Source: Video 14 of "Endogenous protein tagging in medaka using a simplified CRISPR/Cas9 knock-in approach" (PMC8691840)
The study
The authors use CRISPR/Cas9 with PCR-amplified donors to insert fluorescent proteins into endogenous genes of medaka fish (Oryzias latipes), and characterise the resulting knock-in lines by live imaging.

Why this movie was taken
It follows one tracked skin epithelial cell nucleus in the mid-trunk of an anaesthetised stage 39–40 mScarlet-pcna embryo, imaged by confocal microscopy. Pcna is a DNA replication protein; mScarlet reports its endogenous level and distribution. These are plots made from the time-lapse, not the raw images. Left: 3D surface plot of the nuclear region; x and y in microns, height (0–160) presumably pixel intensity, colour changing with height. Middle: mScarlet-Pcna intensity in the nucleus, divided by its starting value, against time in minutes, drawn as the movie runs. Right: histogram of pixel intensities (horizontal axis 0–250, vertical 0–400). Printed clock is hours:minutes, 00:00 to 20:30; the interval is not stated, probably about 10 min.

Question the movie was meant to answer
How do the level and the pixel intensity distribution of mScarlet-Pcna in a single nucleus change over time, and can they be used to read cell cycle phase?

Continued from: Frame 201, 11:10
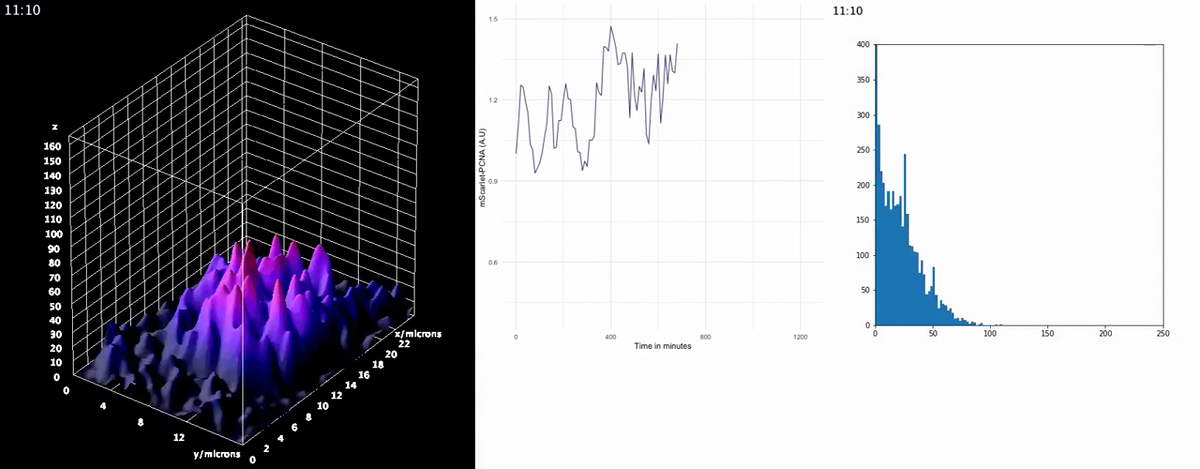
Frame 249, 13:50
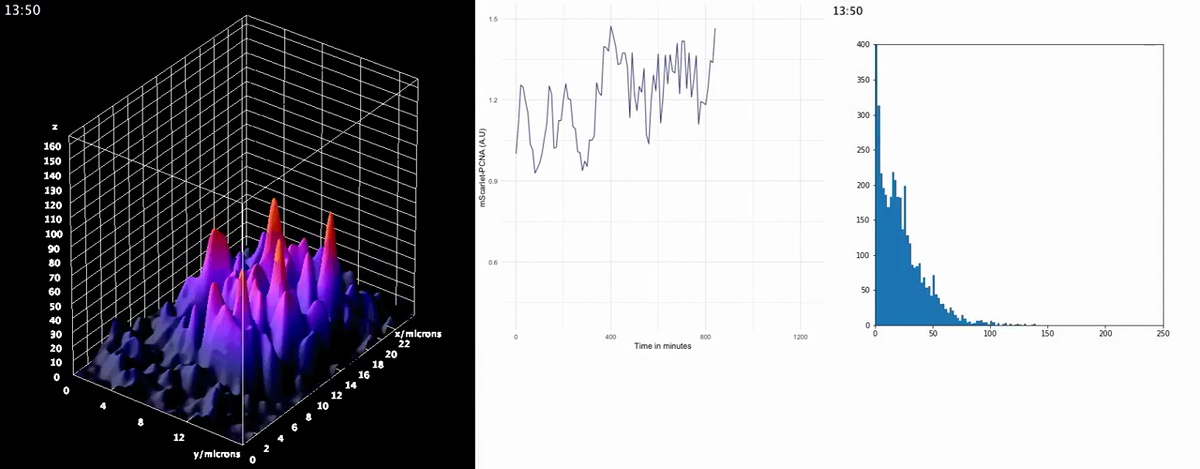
The nucleus gathers Pcna into replication foci, gradually at first and then clearly. From about 12:00 the bright pixels begin to repeat from one time point to the next: a cluster of small bright sites recurs along one flank for over an hour, the pixel tail keeps reaching past 100, and the intensity distribution stays wider than before. At 13:50 several separate peaks stand up together across the nucleus, the tallest near 120–130, and the tail reaches about 140. At 11:10, with nearly the same total, the tail was very sparse and ended near 110. Most nuclear pixels still sit near 15–30, so a bright minority has grown without the whole pool brightening, as expected when Pcna clamps load at replication sites in S phase.

The level swings between about 1.2 and 1.4 of its starting value until 12:40, drops to 1.11 by 12:50, then climbs from about 1.18 at 13:20 to 1.34 at 13:50. Movement through the optical section probably contributes to that rise. The flank clustering held through the dip at 12:50, so it does not depend on the total. S phase is now well favoured over G1 or G2, provided the new, taller foci persist.

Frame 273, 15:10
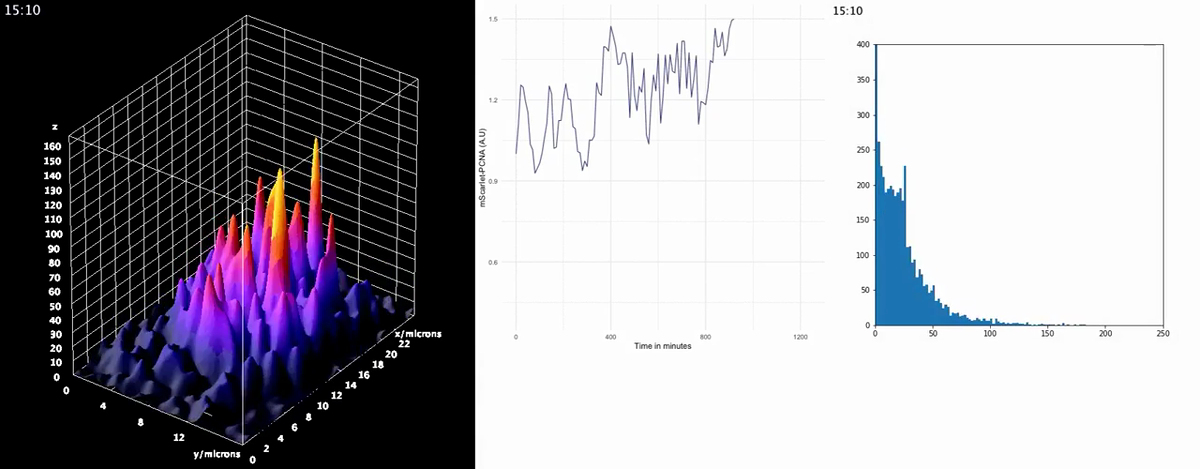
The nucleus now meets the test I set: Pcna has gathered into foci that last, so S phase is well supported. A tall central peak stands in nearly the same place from 14:30 to 15:10, sometimes splitting into two tips, and the bright site beneath it can be followed back to about 14:00. Noise or a passing focal shift would hardly hold one spot for over an hour, whereas clamps loaded at a group of active replication forks would. Foci on the far side of the nucleus are also forming: they are weaker and variable at first, stand tall by 15:00, and one becomes the tallest narrow peak at 15:10. Smaller peaks around them still come and go.

The pixel tail stretches from about 140 to about 180, while most nuclear pixels stay near 15–30. The level moves only between about 1.36 and 1.50 of its starting value, ending at its highest yet. Pcna is therefore mostly being redistributed into bright sites, with perhaps modest accumulation. Fewer, larger foci would fit mid to late S, though the exact stage remains uncertain.

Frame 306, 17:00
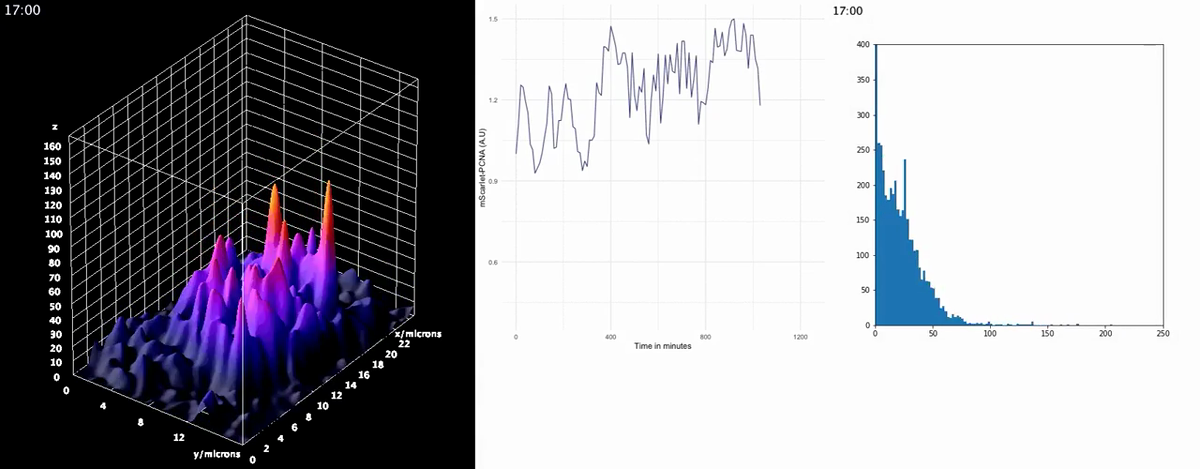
The nucleus goes through its most focal Pcna pattern and then begins to disperse it, as expected as S phase runs toward its end. The central focus and the far-side foci hold their places until nearly 17:00, close to two hours or more, so all pass the persistence test. Clustering reaches its height at 15:40, when about a dozen bright foci stand together and the pixel tail reaches about 240, although the level has eased from 1.50 to 1.38. Clamps are therefore concentrating without a larger total pool. The distribution stays nearly as wide until about 16:30.

By 16:40 about three large foci dominate the surface, fitting late S, when a few very large foci remain in other cells (PMC3447815) and heterochromatin is copied. By 17:00 two tall peaks and a few smaller ones remain above a broader nucleoplasmic mound, and most pixels lie below about 80. The level is still about 1.32, so the foci are fading faster than the total and a shift out of the optical section is not needed to explain it; clamps are probably unloading as replication finishes. Where S ends depends on the rule: the widest pixel distribution, used to mark S/G2 in cultured human cells (PMC5464964), falls at 15:40, while waiting for the last focus to vanish (PMC3447815) would place it after 17:00.

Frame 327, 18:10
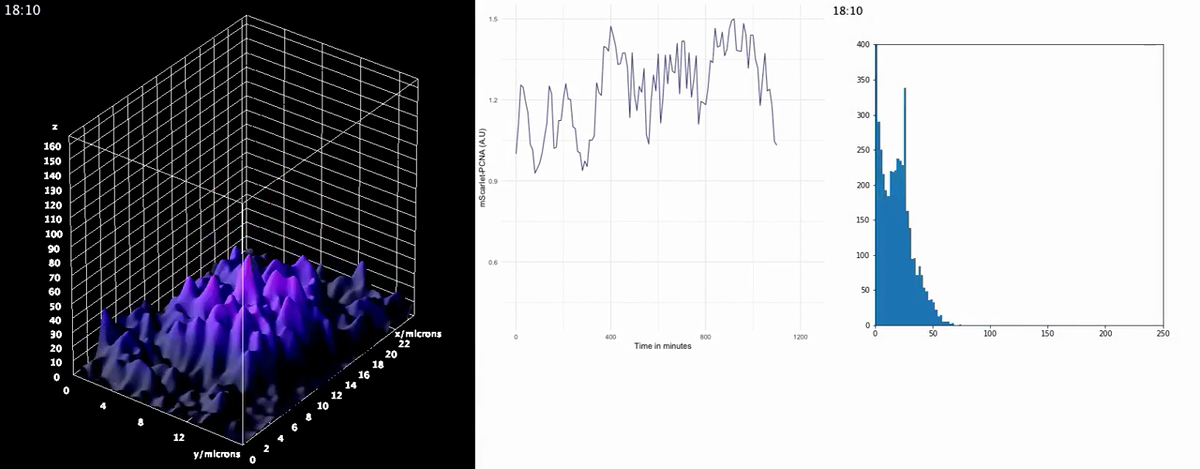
The nucleus loses its last Pcna foci and returns to a dispersed pattern, as expected once replication has finished and G2 is under way. The foci fade stepwise: four tall peaks at 17:10 shrink over the next 20 minutes, only modest peaks are left by 17:40, and none stands out by 18:10. The pixel tail retreats from about 175 to about 70, its shortest since clustering began.

The foci keep shrinking even as the level dips to 1.18 at 17:10 and rebounds to about 1.37 by 17:30. At 17:30 a shoulder forms near 45–50, so Pcna is filling the nucleoplasm while its brightest sites fade. That supports clamps unloading as replication finishes rather than a focal shift. Strong clustering lasted roughly 3.5 hours, and the weaker flank clustering began nearly two hours before it; still smaller early S foci may have been missed.

The level then slides to about 1.05 by 18:10, with most nuclear pixels near 15–25. Neighbouring nuclei do not dim with it, so focus or bleaching across the whole field is an unlikely cause; degradation, export or movement of this nucleus could contribute. Pcna still fills a distinct nuclear mound, so the nuclear envelope is probably intact and G2 fits best.

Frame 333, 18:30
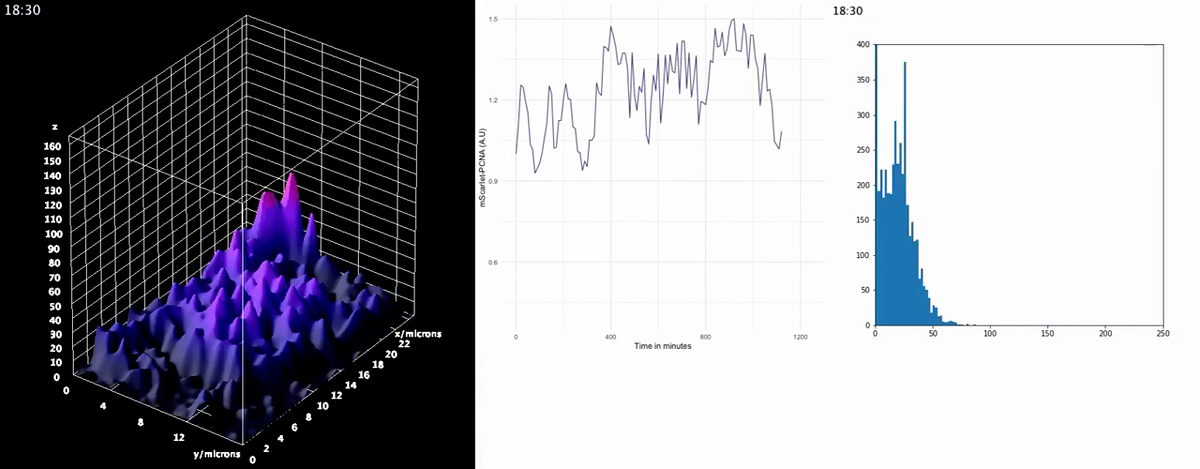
The nucleus still fits G2: Pcna stays dispersed and its level settles, at about 1.05, 1.03 and 1.02 of its starting value from 18:10 to 18:30. The slide since 17:30 has slowed almost to a stop near 1.0, so Pcna is not being lost at a constant rate.

By 18:30 two broad peaks and a smaller one stand at the far edge of the plotted region, where nothing stood out ten minutes earlier. These are not replication sites: in the authors' recording of this nucleus a bright, elongated structure lies just outside the nuclear outline at this moment, probably part of another cell passing by. The pixel tail within the nucleus extends only from about 70 to 85–90, far short of the 240 seen at peak clustering.

Elsewhere the mound is broader and flatter, with fewer near-background pixels and more at about 15–35. Pcna may be spreading outward, but without a clear drop in level or loss of the mound, this does not show nuclear envelope breakdown.

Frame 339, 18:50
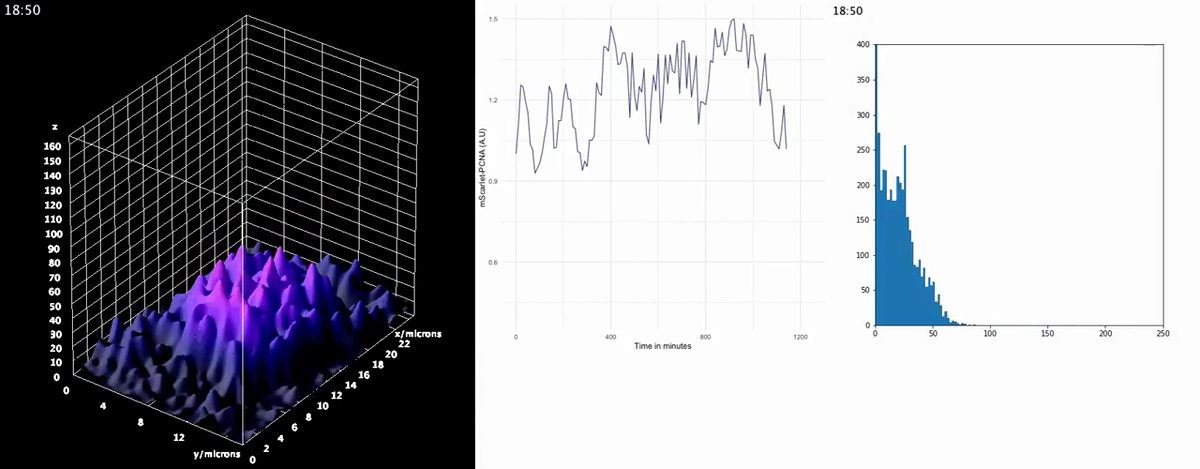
The nucleus keeps its Pcna dispersed and shows no return to replication, which strengthens G2. The edge peaks of 18:30 are gone by 18:40 and do not come back, as expected if a neighbouring structure was passing beside the nucleus. The pixel tail still ends near 75–85, far below its late S reach.

By 18:50 Pcna fills a more sharply bounded mound of many similar peaks, with more pixels at about 40–60 and fewer at 15–30. This reverses the outward spread I suggested at 18:30, and a distinct mound fits an intact nuclear envelope. The level rises with it, from about 1.02 at 18:30 to 1.08 and then 1.18 of its starting value, so the total and the mid-range pixels move together and nothing here requires the nucleus to have changed shape. A gain of this size in 20 minutes lies within the usual swings and is probably movement through the optical section or noise rather than new synthesis.

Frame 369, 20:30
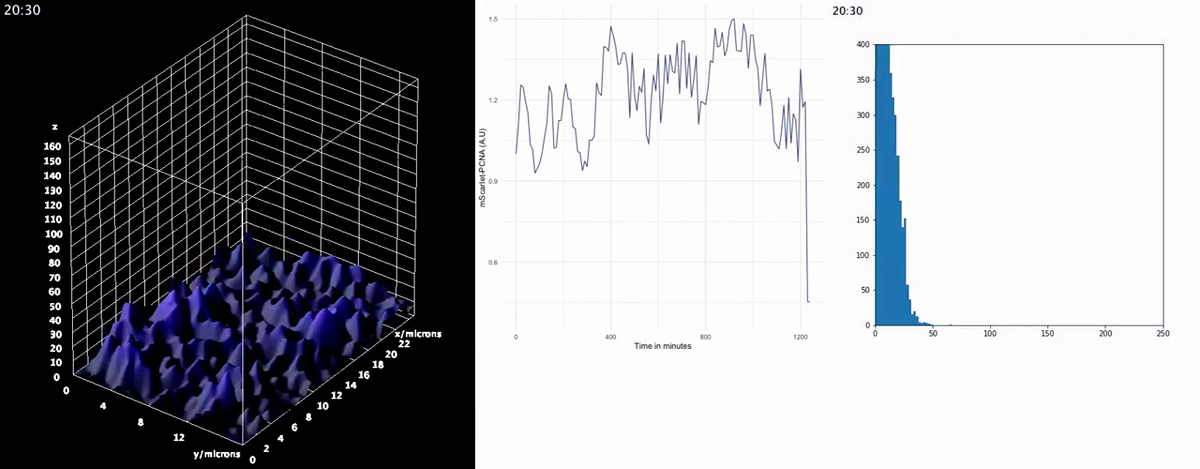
The nucleus first draws in and then stops retaining Pcna, most likely because the cell enters mitosis and its nuclear envelope breaks down. Until 20:10 the G2 pattern holds: Pcna fills a distinct mound while its level swings between about 0.97 and 1.31 of its starting value, with no lasting foci. By 20:20 the Pcna region has shrunk to roughly 13 µm across, from about 15 µm for most of the preceding hours, with steep edges and coarse, tall ridges reaching about 110, while the level stays near 1.19. Chromatin condensing in prophase and rounding of the cell would both produce this.

Ten minutes later the mound is gone and the level has plunged to 0.45, half the earlier floor near 0.93. Nearly all pixels now lie below about 35, with low peaks scattered across the whole region, as expected when Pcna mixes into the cytoplasm. Dilution explains this speed better than degradation. In the authors' recording of this nucleus the neighbouring nuclei stay as bright as before and the area just around the lost nucleus brightens slightly, so loss of focus is an unlikely cause. No separated chromosomes or daughter cells are visible. Clustering thus marks mid-to-late S and sudden loss of the mound marks probable mitosis; gradual level changes alone do not separate G1, early S and G2.

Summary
Pcna is a sliding clamp that holds polymerases on replicating DNA, so its clustering reports replication and its escape from the nucleus reports envelope breakdown. For nearly the first six hours this skin epithelial nucleus held dispersed Pcna, its level swinging between about 0.93 and 1.26 of the starting value. The level first exceeded that range near 06:10, reached about 1.47 around 06:40, then fluctuated between about 1.04 and 1.42 until 13:20; G1 or early S fits, and the authors' recording of the same nucleus labels it S from the start. Weak clustering began along one flank at about 12:00. From 13:50 Pcna gathered into several strong foci, some holding their places for about two to three hours. The level peaked near 1.50 at 15:10–15:20, and clustering peaked at 15:40, when the pixel tail reached about 240. The foci faded from about 16:40 and were gone between 17:40 and 18:10, probably because clamps unloaded as replication finished. Pcna then stayed dispersed, consistent with G2. At 20:20 the nucleus was compact; by 20:30 the nuclear mound had vanished and the level had fallen to 0.45, probably because the cell entered mitosis.

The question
Partly. The pixel distribution reads phase better than the level. Lasting foci with a long bright tail mark probable mid-to-late S (13:50–17:10, seen at 15:10). The end of S depends on the rule: the authors' recordings of this nucleus place S/G2 at the widest distribution, 15:40, as done in cultured human cells (PMC5464964), whereas scoring loss of the last focus (PMC3447815) puts it at about 17:40. Foci that hold their places until nearly 17:00 suggest that some replication continued past 15:40. Collapse of both mound and level at 20:30, just after the nucleus drew in and while neighbouring nuclei stayed bright, marks probable mitotic entry. The level drifts up toward S and down afterwards, but fast swings overlap between phases: values near 1.0–1.3 occur both before clustering and in presumed G2. G1, early S and G2 look alike (02:40, 08:20), so order in time is needed to separate them. One nucleus without daughter cells or an independent phase marker cannot validate these calls.

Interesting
1. Clustering outlasted the rise in level: by 15:40 the tail had lengthened to about 240 while the level eased from 1.50 to 1.38. Late S may therefore depend on redistributing existing Pcna rather than adding more. I am moderately confident; FRAP of foci and nucleoplasm, with an EdU pulse, would test it.

2. The level fell by about 30% between 15:10 and 18:10, back near its starting value before the final collapse. Neighbouring nuclei did not dim over that time, which argues against bleaching or a focus change across the field. It could reflect degradation, export, dilution in a growing nucleus or movement of this nucleus alone; my confidence in any one is low. Whole-nucleus volumes with a co-expressed H2B reporter, with and without proteasome or export inhibitors, would separate these.

3. During the first six hours the level rose and fell repeatedly over roughly one to two hours, between similar limits, while the brighter side of the nucleus switched back and forth. Neighbouring nuclei did not follow, so tilting or bobbing of this one nucleus is likeliest; cyclic import and export is possible but speculative. Fast whole-nucleus stacks with an inert nuclear fluorophore would distinguish them.

